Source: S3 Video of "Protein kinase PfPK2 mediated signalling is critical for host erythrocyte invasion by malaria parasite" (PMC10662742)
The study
The authors made a conditional knockout of PfPK2 in blood-stage Plasmodium falciparum (line PfPK2-loxP). Rapamycin (RAP) activates a split Cre recombinase that cuts out the floxed PfPK2 gene; DMSO is the control. They ask what the kinase does in the asexual blood cycle.

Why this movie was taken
It is one of three RAP-treated examples, with one DMSO control movie for comparison. Parasites were treated with RAP at ring stage for 6 h, grown to schizonts, held with the PKG inhibitor ML10 alongside fresh human erythrocytes, then washed and filmed at 37°C on concanavalin A-coated glass, to follow merozoites after release. Single greyscale transmitted-light panel (exact contrast mode not stated), with no fluorescent marker shown. The paper gives about one image every 2 s; the printed clock runs from 0 to 10 min 0.3 s over 301 frames. A scale bar is drawn but its length is not stated.

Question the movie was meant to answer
How do merozoites lacking PfPK2 and the erythrocytes around them behave over the minutes after release?

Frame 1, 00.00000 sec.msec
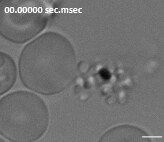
A schizont of *P. falciparum* has just released its daughter merozoites, the short-lived invasive stage that must enter a new erythrocyte within minutes. ML10 held the parasites just before egress by blocking PKG, and washing it out lets that kinase start the protease cascade that opens the vacuole and host membrane. In wild-type parasites, a merozoite then attaches and dents the erythrocyte, turns its apical end inward, and secretes micronemes and rhoptries. The secreted AMA1 and RON proteins form a tight junction, and an actomyosin motor drives entry, typically in under a minute; the erythrocyte often turns spiky (echinocytosis) and later recovers. Here the floxed PfPK2 gene should have been excised, so the movie tests which of these steps still work without the kinase.

Egress is already over in this frame: about a dozen small merozoites lie loosely around the dense haemozoin of the residual body, with no enclosing host membrane visible. Those nearest the large neighbouring erythrocyte lie against or very near its edge, though a still frame cannot separate attachment from proximity. That cell and the one below it have smooth contours, with no clear indentation or spikes, so their surfaces show no invasion response yet. The textured cell at the far edge may already carry a parasite, but this is uncertain.

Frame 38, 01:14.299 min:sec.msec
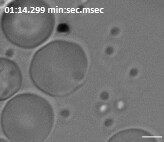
At least one merozoite has already pulled hard on the large neighbouring erythrocyte, and the host has gone through a brief wave of deformation and recovered from it. Several merozoites brushed its facing edge in the first ten seconds without leaving a lasting dent. From about 0:32 two lie against the rim, and by 0:44–0:50 the membrane caves in around a dark body, to roughly a third of the cell's radius. In wild-type parasites, strong deformation of this kind precedes entry, with about 10 s of contact and deformation and another 10 s of internalisation (PMC4344246).

The rim is nearly round again by about 0:54, but a faint merozoite-sized ring stays just inside it, and at 1:14 a dark body reappears there beside a slightly uneven edge. The parasite probably never left. It may be bound just above or below the edge, embedded in the membrane, or already inside; these frames cannot separate the three. The broad shadow that crossed this edge at about 1:02 was the drifting haemozoin. No erythrocyte has turned spiky.

The other merozoites have scattered, most within the first half minute. About nine lie free at different heights, and their wandering could be Brownian motion and flow.

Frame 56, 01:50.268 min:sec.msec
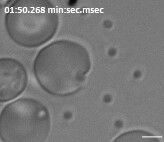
The large erythrocyte deforms a second time, now with a merozoite fixed in the dent. By about 1:20 its membrane has formed a sharp notch with the dark body in it, at the same stretch of rim that caved in at 0:44–0:50, and the notch persists to 1:50. If PfPK2 was lost in this parasite, firm binding and strong host deformation can still occur. In other work, deformation needs the merozoite's actomyosin motor and is lost without it (PMC4344246, PMC6030552), so the motor here probably generates force.

Two readings remain. The merozoite may be stalled before or during entry: it has held its place for about 30 s without visibly moving deeper. Alternatively, it may have embedded or entered during the first wave, the notch then being the host's later shape change, which in wild-type invasion begins about half a minute after entry (PMC4344246). I favour a stall, because the body sits in a cleft at the rim, but not firmly. The erythrocyte has not become spiky.

A second, out-of-focus merozoite reaches the lower erythrocyte by about 1:28–1:32 and stays over it without denting the outline. Six others remain free and only jiggle in place, consistent with Brownian motion or loose sticking to the coated glass.

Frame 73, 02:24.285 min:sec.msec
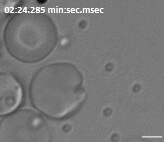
The merozoite in the notch is still bound after about a minute and has not visibly gone deeper. The erythrocyte shifts and turns while the notch stays with the parasite, so the two are firmly held together and not merely overlapping. Wild-type entry, once begun, is usually finished by now, so this favours a stall after attachment and deformation, perhaps before a working tight junction forms or before the motor can drive entry; the images cannot say which. The bright fold along the erythrocyte's lower flank may be real buckling, but a neighbouring cell brightens similarly, so tilt or focus could explain it. No spikes have formed.

The merozoite over the lower erythrocyte remains there without visible indentation. Another wanders, changing height, to beside the upper erythrocyte, covering several micrometres in about 30 s, as diffusion would allow. The other free merozoites keep their spacing while the whole field drifts, suggesting that they rest on the glass.

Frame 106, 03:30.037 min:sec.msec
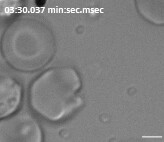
The erythrocyte holding the notched merozoite is now losing its smooth shape as a whole, possibly the start of echinocytosis. From about 3:00 its far shoulder flattens, and by 3:30 its outline has straight facets and corners while the notch has become deeper and wider. Focus also shifts, but the upper erythrocyte stays round, so the change looks specific to the cell with the bound merozoite. In other work, such shape change is linked to rhoptry discharge and occurs even when entry is blocked (PMC4344246), so it would not by itself prove completed invasion. No separate parasite is visible inside, but the notch is too blurred to place the merozoite, so stalling remains the likelier reading, not a certainty.

Another merozoite passes between the erythrocytes from about 2:58 and touches this shoulder just as it straightens. It may have pressed on the cell briefly, but the facets outlast its passage. The merozoite over the lower erythrocyte still makes no dent. One free merozoite that seemed to rest on the glass lifts out of focus by 2:50 and drifts away over the next half minute.

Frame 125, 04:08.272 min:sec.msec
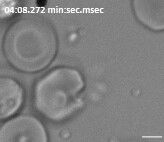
The erythrocyte with the bound merozoite goes on reshaping without becoming spiky: its outline stays faceted, the notch persists, and from about 3:36 a curved contour appears in its interior and tightens by 4:08 into a partial ring just inward of the notch. The arc is wider than a free merozoite, at least at first, and emerges gradually, so I read it as a membrane fold or deepening dimple, probably from the same surface distortion. A parasite in a new vacuole could also look like this, but I see no merozoite travelling inward, and a dark body still appears to sit in the notch. Stalled entry remains the better reading, now less securely.

A free merozoite meets this host without staying. It had held its place beyond the notched side since about 1:20, then at 3:52 lifts from the glass, brightens as it changes height, and reaches the notched cell's flank by 3:56–4:02. By 4:08 it has moved off with another blurred body, probably also a merozoite, leaving no new dent. Its release shows that these merozoites stick only loosely to the glass. Over the lower erythrocyte, the bright spot could now be the cell's own dimple, so persistent attachment there is uncertain.

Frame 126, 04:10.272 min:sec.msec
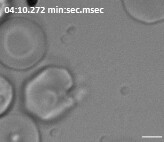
The host cell and its bound merozoite show no new step in these two seconds. Almost everything, including the free merozoites, moves together by a similar amount, so the field has shifted and the parasites have not migrated. The erythrocyte keeps its faceted outline and notch without spikes. Its inner arc keeps the same place relative to the notch and only softens as focus changes, so it shows no sign of a merozoite moving inward. This fits a persistent membrane fold and still favours stalled entry, though the parasite in the notch is now harder to make out.

One or both of the blurred bodies, probably merozoites, now lie closer to the notch mouth, so the separation I noted at 4:08 was not a lasting departure. Brownian motion could bring them back, and without a fresh dent this is proximity, not demonstrated attachment.

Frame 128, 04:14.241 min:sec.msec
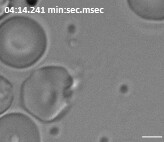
The merozoite at the deformed erythrocyte appears to be still held at the rim, nearly three minutes after the notch formed. The focal plane moved here, turning the free merozoites from faint rings into compact dark spots. In this plane a similar dark body sits in the notch at 4:12 and 4:14, which restores some confidence that the parasite remains at the cell edge. The interior arc becomes a soft, elongated crescent instead of a compact spot, so a fold or dimple in the host membrane is likelier than an internalised merozoite. This strengthens the case for stalled entry.

The host remains notched and unspiked. Its far side looks a little rounder in this plane, but its straight lower flank and corner remain, so focus explains only part of the faceting. A bright body, probably another merozoite at a different height, now lies against the upper lip of the notch; its attachment is unproven. Near the upper erythrocyte, one free merozoite shifts by about its own width, as diffusion would allow.

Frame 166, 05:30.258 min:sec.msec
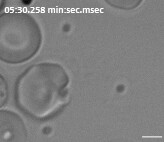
The merozoite in the notch remains bound to the erythrocyte rim without visibly entering, just over four minutes after the dent formed. Its dark body is clear from about 4:40 to 5:30, cupped in a cleft at the cell edge and no deeper. This favours adhesion and host deformation without progress to penetration. A failed junction or another apical defect could explain it; a dead motor is less likely, because merozoites without a working motor do not deform erythrocytes (PMC6030552). The interior crescent stays broad and soft, so it still reads better as a membrane fold than an internalised parasite.

The host stays angular while the upper erythrocyte remains round. It neither develops spikes nor rounds up, suggesting sustained membrane stress or slow recovery.

The bright body at the notch lip is gone by 4:26, one is back at the host's upper shoulder at 4:30 and gone again within seconds, and another comes close to a free merozoite, then leaves, so all these contacts were transient. The compact bright spot over the lower erythrocyte resembles these raised bodies, making a merozoite resting there plausible again, still without a dent.

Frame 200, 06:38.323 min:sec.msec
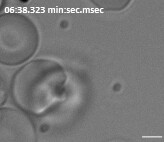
The merozoite in the notch is still bound to its erythrocyte without visibly entering, more than five minutes after the dent formed. Its dark body stays cupped at the same depth through 6:26, while the host remains angular and unspiked. Such a long hold points to strong adhesion with arrested entry, though it cannot show which later step has failed. The interior crescent varies in sharpness but does not travel inward, so it still reads as a membrane fold.

The dramatic change at 6:38 is probably not a host response: a broad, out-of-focus ring of roughly erythrocyte size now overlaps the notched cell, most likely another erythrocyte floating above it. The parasite still appears in the cleft beneath.

The bright body over the lower erythrocyte wanders relative to that cell's edge, so it is probably a loosely associated merozoite and not a fixed dimple. It crosses the edge of the field from about 6:06 and flickers in and out of view there to 6:22, so there is no sign that it detached. The three isolated free merozoites remain extracellular.

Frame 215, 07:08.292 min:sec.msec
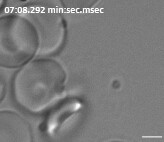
Two fresh erythrocytes drift into the free merozoites, giving them new chances to attach, but neither host shows an invasion response yet. The cell floating over the notched host at 6:38 was indeed another erythrocyte: it sharpens and slides off to lie by the upper one, its edge meeting a free merozoite by 7:04. A second settles in and tilts nearly on edge, reaching the lowest merozoite by 7:08. Both merozoites stay put, as if stuck to the glass, so the hosts came to them and binding is unproven. The tilt is probably tumbling, not invasion-driven deformation.

The original merozoite remains in its cleft, no deeper more than five and a half minutes after the notch formed, so arrested entry still fits best. Its unspiked host keeps a straight flank, but its interior crescent fades to a faint central ring, now closer to an ordinary dimple. A bright body is in view over the lower erythrocyte at the field edge at 6:44–6:48, still loosely placed and without a dent.

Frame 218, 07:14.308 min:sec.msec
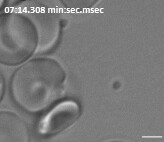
The newly arrived erythrocytes are moving past the free merozoites without showing an invasion response. The tilted cell rolls from nearly edge-on toward a more open face within about six seconds, sliding over or under the lowest merozoite, which is hidden by 7:14. This fits passive tumbling. Hiding the parasite is not evidence of entry. By the upper erythrocytes, the host edge draws back while its merozoite barely moves and ends up outside the rim, still touching it. No dent is clear there, so this merozoite is probably held by the glass and only weakly attached to the cell, if at all.

The original merozoite is harder to follow: the cleft persists, but its dark body fades to a small patch at the rim. A slight tilt or focus change is likelier than entry or detachment, since no body moves inward or leaves. The host's central ring regains contrast in nearly the same place, supporting a dimple. Arrested entry remains the best reading, and the host has no spikes.

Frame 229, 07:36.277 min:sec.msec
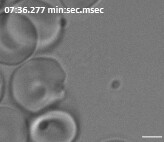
The lowest merozoite reappears as the tumbling erythrocyte settles almost face-on, and it has probably not invaded. A compact dark body emerges inside that cell's outline between 7:32 and 7:36, which alone could suggest internalisation. However, it lies almost exactly where the uneven spot at the cell's edge was at 7:14, while the rim slides outward past it. This suggests the merozoite is stuck to the glass, with the cell passing over or under it. No dent accompanies the change.

The original merozoite is again detectable as a dark patch above a bright, projecting lip of the cleft, from about 7:22. This supports tilt or focus as the cause of its earlier fading. The patch is soft and overlaps the rim, so partial embedding cannot be excluded, but it does not travel inward. Its host remains angular and unspiked, consistent with arrested entry.

The upper erythrocyte's edge again meets its merozoite without clear indentation, leaving firm attachment unproven.

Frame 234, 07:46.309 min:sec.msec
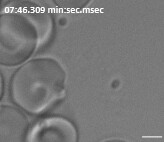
The two merozoites touched by drifting erythrocytes now look stuck to the glass rather than bound to a host. The upper erythrocyte withdraws over these ten seconds, and by 7:46 a clear gap separates it from its merozoite, which stays behind with its own halo and leaves no dent or membrane tether. Any adhesion was therefore too weak to hold the cell.

The tumbling erythrocyte also slides on while the lowest merozoite barely moves. Its dark body, inside the cell's outline at 7:36, becomes a pale, uneven spot under or over the thick rim by 7:40–7:46. An internalised parasite would have travelled with its host, so this strengthens the case against invasion.

The original merozoite still appears as a soft dark patch at the cleft, no deeper more than six minutes after the notch formed. Its host keeps a straight flank and a corner without spikes, but the cleft is now shallower than it was around 6:00, so the membrane may be starting to relax around the parasite, unless the cell has tilted. By contrast with the passing contacts, this bond has held through host movement, so arrested entry after strong attachment remains the best reading.

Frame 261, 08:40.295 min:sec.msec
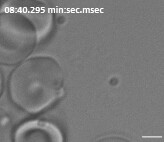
The original merozoite still appears bound at its host's rim, more than seven minutes after the notch formed, while the host membrane around it partly recovers. Its dark patch softens and by 8:40 breaks into fainter spots behind the bright lip, the cleft has become shallow, and the rim now curves outside the patch. The patch does not progress inward and the central dimple also blurs, so focus or tilt may contribute. Relaxation of the membrane around a parasite held at the surface fits this, but so does partial embedding. The lower corner and straight flank remain without spikes, so recovery is incomplete, still consistent with arrested entry.

The lowest merozoite remains nearly fixed while the erythrocyte rim shifts across it. It lies at the outer rim by 7:56 and looks overlapped by it at 8:22 and 8:40, without being carried along or leaving a clear dent. This reinforces attachment to glass over invasion. The upper erythrocyte's edge again approaches its merozoite without deforming.

A bright body, probably a merozoite, reappears as the lower erythrocyte's outline fades and shifts away, leaving its attachment uncertain.

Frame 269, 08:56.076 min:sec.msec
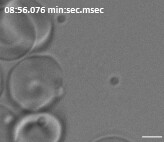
The lowest merozoite now appears farther inside the tumbling erythrocyte, but the cell's movement explains most of this better than invasion. As the erythrocyte slides toward the notched host, its rim advances past the merozoite, which goes from overlapping the thick outer rim at 8:40 to a small, ringed dark body at the inner edge of that rim by 8:56, without a clear dent. The merozoite shifts the same way by only about half as much, though more than the isolated free merozoite does. Weak drag by the cell or refraction through its rim could explain this, so my "stuck to the glass" reading was a little too firm.

The original merozoite's dark patch stays at the same cleft and depth, more than seven and a half minutes after the notch formed, still consistent with arrested entry. Its host's lower corner looks blunter where the sliding cell meets or overlaps it, probably through contact or optical overlap rather than recovery. No spikes form. The bright body persists as the lower erythrocyte's outline returns around it, so their association remains uncertain.

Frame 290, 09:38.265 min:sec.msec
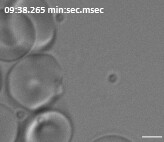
The lowest merozoite shows no sign of having invaded the tumbling erythrocyte, which slides past while the parasite moves only with the field, by about as much as the isolated free merozoite. Inside the cell's outline through 9:32, it is a small ringed spot over the thick rim by 9:38, further round the cell than where it first crossed. That restores the "stuck to the glass" reading, and the drag I suggested was at most minor.

The bright body by the lower erythrocyte is very probably a merozoite: it drifts toward the notched host, turns dark by 9:32, then appears as a small ringed body between the cells, as expected if it changed height. Neither neighbour is dented, so crowding may explain its position.

The original merozoite's patch is fragmented but remains at the cleft more than eight minutes after the notch formed. Embedding cannot be excluded, yet nothing travels inward, which fits arrested entry. Its host's lower corner sharpens again as the sliding cell shifts, so the earlier blunting was contact or overlap, not recovery. No spikes form.

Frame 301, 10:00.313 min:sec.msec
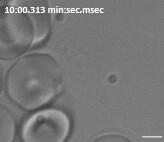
The original merozoite ends the movie apparently still bound at its host's cleft, about eight and a half minutes after the notch formed, with its fragmented patch no deeper. Its host is still unspiked and keeps a corner and one straight flank, but the cleft is now shallow and the outline smoother than at 3:30–6:00, so the membrane has probably relaxed in part. Arrested entry after strong attachment is the best reading. Adhesion seems intact, and the earlier strong deformation argues that the motor worked, since parasites without it do not deform erythrocytes (PMC6030552); a step such as apical secretion or tight-junction formation is the likelier failure. Partial embedding or an unseen early entry at the rim remains possible.

The merozoite between the cells fades by 9:42, brightens by 9:46 and drifts toward the lower erythrocyte by 9:52. It is no longer visible by 10:00 and leaves no dent, as expected for passive movement through changing heights. The tumbling erythrocyte slides a little while the lowest merozoite barely moves, ending as a dark body at the inner edge of the rim, so it still looks stuck to the glass. The upper erythrocyte again draws away from its merozoite.

I saw no completed invasion, but many merozoites left view, and linking this arrest to PfPK2 needs the DMSO control.

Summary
*P. falciparum* merozoites leave a ruptured schizont and must soon attach to an erythrocyte, deform it, orient apically, secrete their organelles and drive themselves in through a tight junction. At 0:00 about a dozen merozoites surrounded the haemozoin-bearing residual body, and most dispersed within half a minute. From about 0:32 two lay against the neighbouring erythrocyte, which caved in strongly at 0:44–0:50 and was nearly round again by 0:54, with a faint body still just inside its rim. A second, lasting notch formed at the same site by 1:20, and the whole cell turned angular from about 3:00–3:30. The merozoite appeared to stay at that cleft until 10:00 without visibly moving inward, although its image became faint and fragmented. The host never turned spiky. Its cleft was deepest from about 3:10 to 6:00 and clearly shallower after 7:10, so the membrane probably relaxed in part. Other merozoites drifted or rested loosely on the glass; one lifted off at 3:52, touched the notched host and left. Erythrocytes sliding over two of them after 7:04 were not clearly dented or invaded.

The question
The movie answers this partly. After RAP treatment, at least one merozoite could apparently attach and strongly deform an erythrocyte, but I saw no completed invasion in 10 min. The key frames are 0:44–0:50 (first deformation), 1:20–1:50 (lasting notch), 3:30 (whole-cell deformation), 4:40–6:26 (dark body held at one depth) and 10:00 (no clear inward movement). In the study's DMSO movie, a merozoite appears inside its host by about 1:00, the host crenates at about 1:10–2:00 and has largely rounded up by 2:40. Here the first deformation and the delayed shape change come at similar times, so early embedding or entry at the rim cannot be excluded. The persistent cleft and the body that stays in it still favour a block after attachment and deformation. The failing step is not visible, and many merozoites left view. Attributing the arrest to PfPK2 loss needs excision data and counts over many egress events.

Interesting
1. The dent outlasted normal entry many times over. Strong deformation needs the merozoite's actomyosin motor (PMC4344246, PMC6030552), so the motor probably worked while secretion or junction formation failed. I am fairly sure of the prolonged association, not of its cause. AMA1 secretion assays, RON4 staining and comparison with R1 peptide could separate these steps.

2. The host became angular without spikes, then partly relaxed. In other work, blocking PfRh5–basigin binding leaves strong deformation without echinocytosis, whereas blocking AMA1–RON2 allows it (PMC4344246), so weak or absent rhoptry discharge is one explanation. It would not be a general rule: in another RAP-treated movie of this study, two erythrocytes turn fully spiky by about 1:35. I am confident that spikes were absent here, and fairly sure of the relaxation, though tilt may add to it. Simultaneous calcium imaging, a rhoptry-discharge reporter and three-dimensional membrane imaging would test it.

3. Late contacts with glass-resting merozoites gave no clear response (7:04–10:00). Ageing, poor orientation on concanavalin A or a kinase-linked defect could each explain this. The lowest merozoite kept its place relative to an isolated one while the erythrocyte slid over it, so I am fairly sure that contact was passive. Optical tweezers could present fresh and aged control and knockout merozoites to erythrocytes on non-adhesive glass.

